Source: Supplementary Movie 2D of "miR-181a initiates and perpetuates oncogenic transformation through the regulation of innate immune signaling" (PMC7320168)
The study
The authors stably overexpress the microRNA miR-181a in cultured human fallopian tube secretory epithelial cells, the cells from which most high grade serous ovarian cancers are thought to arise. They compare these cells with scramble-microRNA controls, looking at growth, nuclei and division. The line, FT237, is patient-derived and immortalised with hTERT, TP53 knockdown and mutant CDK4 (R24C).

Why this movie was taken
It is part of the live imaging of nuclei in interphase cells. It shows FT237 cells overexpressing miR-181a (pmiR-181a); matching movies show the scramble control. Green is the SV40-GFP reporter (CellLight Nucleus-GFP, delivered by BacMam), which labels the nucleus; grey is the transmitted-light image of the cells. This is the single-panel merge of the two; Movie 2C is the GFP channel alone. Cells were filmed on an inverted microscope for 48 h with an image every 2 min; the part shown here, and whether every image was kept, is not stated. No clock or scale bar is visible.

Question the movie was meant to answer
Does the distribution of the GFP signal between nucleus and cytoplasm change over time in a miR-181a-overexpressing cell, and if so, when and how?

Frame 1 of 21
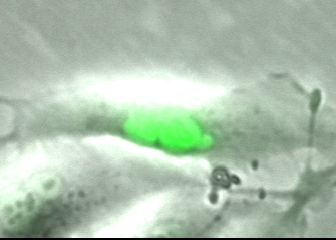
The cell at the centre is an elongated, spread fallopian tube secretory cell in interphase, and its nucleus is still holding its contents. SV40-GFP carries a nuclear localisation signal, so importins continually carry it through the nuclear pores, and an intact envelope keeps it concentrated inside. The reporter therefore tests that barrier. If the membranes tear, GFP should spill into the cytoplasm within minutes, and it should return only once the hole is sealed, in other cells by BAF and ESCRT-III, and import resumes. The experiment asks whether miR-181a-overexpressing nuclei lose this containment without dividing.

At this moment compartmentalisation looks good: GFP fills the nucleus, and the surrounding cytoplasm shows little signal above the grey transmitted-light background. The nucleus is not a smooth oval, however. A notch indents one long side, and a small, rounded, dimmer GFP-filled bulge sits at one tip. This is probably a nuclear bleb, where chromatin or nucleoplasm pushes out through a weak patch of lamina; in other cells such blebs are frequent rupture sites. A micronucleus touching the main nucleus could look the same. Neighbouring cells carry little reporter, as expected from uneven BacMam uptake, so this one nucleus is the readout.

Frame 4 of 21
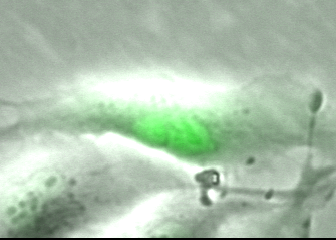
The nucleus has ruptured and is already recovering. Between the first frame and the next, the nuclear GFP collapsed while the cytoplasm on both sides gained signal, so the reporter moved across the envelope; bleaching or loss of focus would not have brightened the cytoplasm. Over the following two frames the nucleus brightened again step by step, though it is still dimmer than at the start and the cytoplasm still holds GFP.

That asymmetry fits the mechanism: soluble protein escapes through a hole by diffusion, whereas its return needs importin-driven transport to outpace a leak that has probably been sealed or narrowed. The cell stayed spread and the nucleus reappeared with the same notch, so this is an interphase rupture, not mitotic envelope breakdown. The bulge at the tip lost its bright, separate outline and is now barely distinguishable, making it a plausible rupture site, but the hole itself is not resolved.

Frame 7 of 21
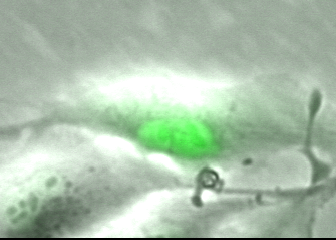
The nucleus is regaining its barrier: SV40-GFP keeps accumulating inside over these three frames, and no second collapse interrupts it. By now it has recovered about half of the brightness it lost, and its border with the cytoplasm is sharper, while the cytoplasm dims but still holds some GFP. Import is therefore outpacing any remaining leak, which suggests that the hole is now sealed or nearly so. Because the same cell is reclaiming its spilled reporter, new GFP synthesis is not needed to explain the rise, though it could contribute.

The nuclear outline hardly changes while it refills. The notch on the long side stays as deep and a GFP-poor cleft still runs inward from it, so returning protein is not visibly smoothing the envelope. A dim GFP-containing shoulder remains at one tip, so the weak patch may persist there. The cell's rear extension, behind the nucleus and away from that tip, is narrowing, and the border with the neighbouring cell has shifted. The cell is still moving and could be loading this nucleus mechanically, though no force is measured here.

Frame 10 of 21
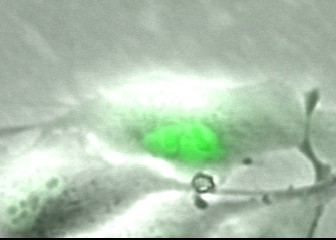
The nucleus is still reclaiming GFP, but more slowly, with no second leak in this interval. Its signal rises by only about 5 to 7% over these three frames, roughly half of the gain in the three before, while the haze in the cytoplasm behind and beside it fades further. Net import therefore continues. It may be slowing because less cytoplasmic reporter remains, or because a small leak or passive escape offsets part of it; the frames cannot separate these. Only a little over half of the lost nuclear signal has returned.

The barrier works again, but nuclear shape has not become normal. The crease still runs inward from one long side, dividing the nucleus into two lobes. A fold in the lamina is probable, and the dimmer shoulder at one tip also persists. The nucleus shifts slightly toward that tip as the bright border with the neighbouring cell moves and narrows and the cell's rear extension continues to thin. The cell thus remains spread and active after the rupture, with no sign of rounding for mitosis or of dying.

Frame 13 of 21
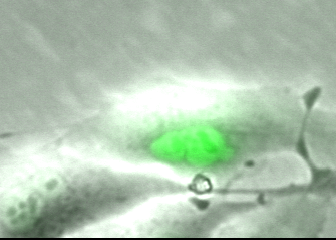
The nucleus is still drawing SV40-GFP back inside, and its deformed outline remains as its contents build up. The reporter rises by about 7% over these three frames against a weak, slowly fading cytoplasmic haze, with no sudden loss. Import therefore exceeds any leak.

The dim shoulder at one tip now stands out as a small, rounded, GFP-containing bulge, apparently where the bulge sat before the rupture. It lost its separate outline when the nucleus emptied and has returned as the nucleus refilled, which fits a bleb sharing its nucleoplasm. A small focus change could exaggerate the return. A micronucleus is possible but less likely, because in other cells a ruptured micronucleus generally does not recover (PMC11445188). If it is a bleb, sealing the membrane has restored the barrier without repairing the weak lamina beneath; in mouse fibroblasts such blebs are long-lived and rupture repeatedly (PMC13761373).

The cleft on the long side persists with no clear change in depth, consistent with a lasting lamina fold. The nucleus shifts and turns slightly as the neighbouring cell's border moves, so cytoskeletal forces may be contributing, but the cell remains spread and in interphase.

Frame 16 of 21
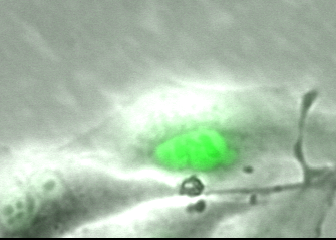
The nucleus has not yet reached a steady state: it is still slowly gaining SV40-GFP, with no second rupture. Its signal rises by roughly another 5 to 7% over these three frames, a similar pace to the two intervals before. The rise is easy to miss here because the nucleus is close to display saturation in this merged image. Import therefore still exceeds escape. About three quarters of the lost nuclear brightness has returned, and the cytoplasm ahead of the nucleus keeps a weak haze.

The deformation outlasts the leak. The cleft still cuts in from the same long side, and the dim, rounded bulge stays attached at the same tip without growing, detaching or emptying. A working barrier and an abnormal outline therefore coexist, as expected if membrane sealing does not rebuild the lamina, though the lamina is not labelled here.

The cell margin near the bulge keeps remodelling: its curved edge flattens and fades while the nucleus shifts slightly. That movement does not trigger another leak, so any mechanical load it imposes is tolerated for now.

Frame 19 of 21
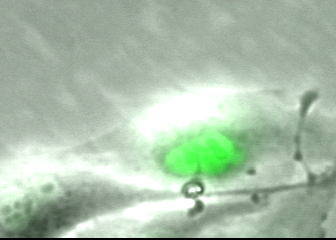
The resealed nucleus is being moved and turned without losing its barrier. SV40-GFP inside continues its slow rise, by about another 7%, and the weak cytoplasmic haze does not surge, so there is no second rupture.

The nucleus advances toward its bulge-bearing tip by roughly an eighth of its length and rotates by about 6 degrees. It moves farther than the nearby cell borders and about three times as far as a granule just beyond its tip, while the rear extension behind it keeps retracting. Cytoskeletal pulling from the front or squeezing from the rear is therefore probably repositioning the nucleus within the cell, though neither is labelled. The cleft in its long side keeps about the same depth; its clearer look here may come from the rotation and the changing transmitted-light contrast beneath the reporter. The dim bulge travels with the tip and keeps its GFP, showing that it remains attached.

The cell body beside the nucleus becomes brighter and more sharply bounded in transmitted light, suggesting local thickening, while the dark strand at the far cell margin thins and becomes beaded. The cell is thus still remodelling its shape and contacts, but it stays spread, without mitotic rounding.

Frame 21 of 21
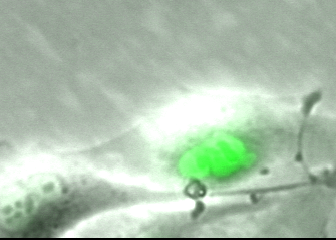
The nucleus ends the movie with its barrier intact and nearly refilled: its SV40-GFP has climbed to about 90 to 95% of the pre-rupture level, against a faint cytoplasmic haze still above where it began. It is also carried further toward its bulge-bearing tip. The granule beyond that tip and the thickened cell body now travel with it by a similar distance, while the neighbouring cell's border moves much less. In this step the nucleus is therefore probably riding with its own cell body as the cell shifts, whereas between frames 16 and 19 it outran the same granule. Movement within the cell and movement of the whole cell body both contribute.

The nucleus tilts slightly further, and its cleft and attached bulge persist without clear change, so refilling has not restored a normal outline.

Overall, this cell shows one abrupt interphase leak, gradual re-import through to the last frame and lasting deformity, with no division. Sealing is inferred from GFP retention, and one cell cannot show that miR-181a caused the rupture; that requires rupture counts in many cells and in the scramble controls.

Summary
The secretory cell keeps SV40-GFP in its nucleus by importin-driven transport through pores, and an intact envelope prevents its escape. This movie has no clock, but the matching scramble-control movie carries one showing 2 min per frame, so 21 frames probably span about 40 min.

At frame 1 the nucleus is full but notched, with a small bulge at one tip. Between frames 1 and 2 its barrier fails: nuclear GFP falls by more than half as the cytoplasm gains signal two- to threefold. Both lobes empty together, so they share one compartment. The nucleus then reclaims reporter, regaining about half of the loss by frame 7 (about 10 to 12 min), so import outpaces any remaining leak, probably because the hole has sealed. Refilling then slows but never plateaus; the nucleus reaches 90 to 95% of its starting brightness at frame 21, leaving some cytoplasmic haze. A cleft persists and the tip bulge reappears, so containment recovers without a normal outline. Throughout, the cell's rear retracts while the nucleus advances about two thirds of its own length and turns about 20 degrees, without a second leak. The cell stays spread and neither divides nor visibly dies.

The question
Yes, the distribution changes: GFP moves abruptly from nucleus to cytoplasm between frames 1 and 2, then returns gradually, half by frame 7 and nearly all by frame 21. Frames 1, 2, 4 and 7 show this best; frames 10 to 21 show the slow remainder without another loss. The movie answers this clearly for one cell. Opposite changes in the two compartments, in a spread interphase cell, with a neighbouring nucleus of nearly constant brightness, support transient nuclear rupture over bleaching or mitosis. The half-recovery time resembles the fast class of ruptures in lamin A/C-deficient mouse fibroblasts, 13 ± 6 min (PMC4962089).

It answers only partly how the change happens. The hole, its location and its repair are not seen, and the real interval is not stated. The merged image saturates over the nucleus and hides the late rise; the GFP-only movie of the same frames does not. The scramble-control movie shows one smooth oval nucleus that keeps its GFP for 18 min, but one cell on each side cannot show that miR-181a caused the rupture.

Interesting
1. The bulge loses its distinct outline after rupture, returns as a dim shoulder by frame 4 and stands out again by frame 13, at the same tip. It may be a bleb over a lasting lamina gap, and perhaps the rupture site. Confidence is moderate for persistence, low for site; a micronucleus is possible but less likely, since ruptured micronuclei generally do not recover (PMC11445188). Image lamin A/C and B1 with fluorescent BAF or cGAS, in three dimensions.

2. The streaks beside the cleft in the refilled nucleus, clearest at frames 13 to 21, are mainly dark bodies in the transmitted-light image, already visible at frame 1, rather than matching gaps in GFP. They are probably nucleoli or folds. The cleft itself is GFP-poor from the start. Confidence is moderate that the streaks are not GFP loss, low for identity. Use confocal imaging with envelope, nucleolar and DNA markers.

3. The rear extension retracts and the cell body becomes more compact while the nucleus moves toward the bulge-bearing tip, already under way by frame 7. Contractility may have loaded the nucleus, or rupture may have altered contractility. Confidence is high for movement, low for any causal link. Inhibit myosin II or ROCK, track myosin and measure rupture rates.

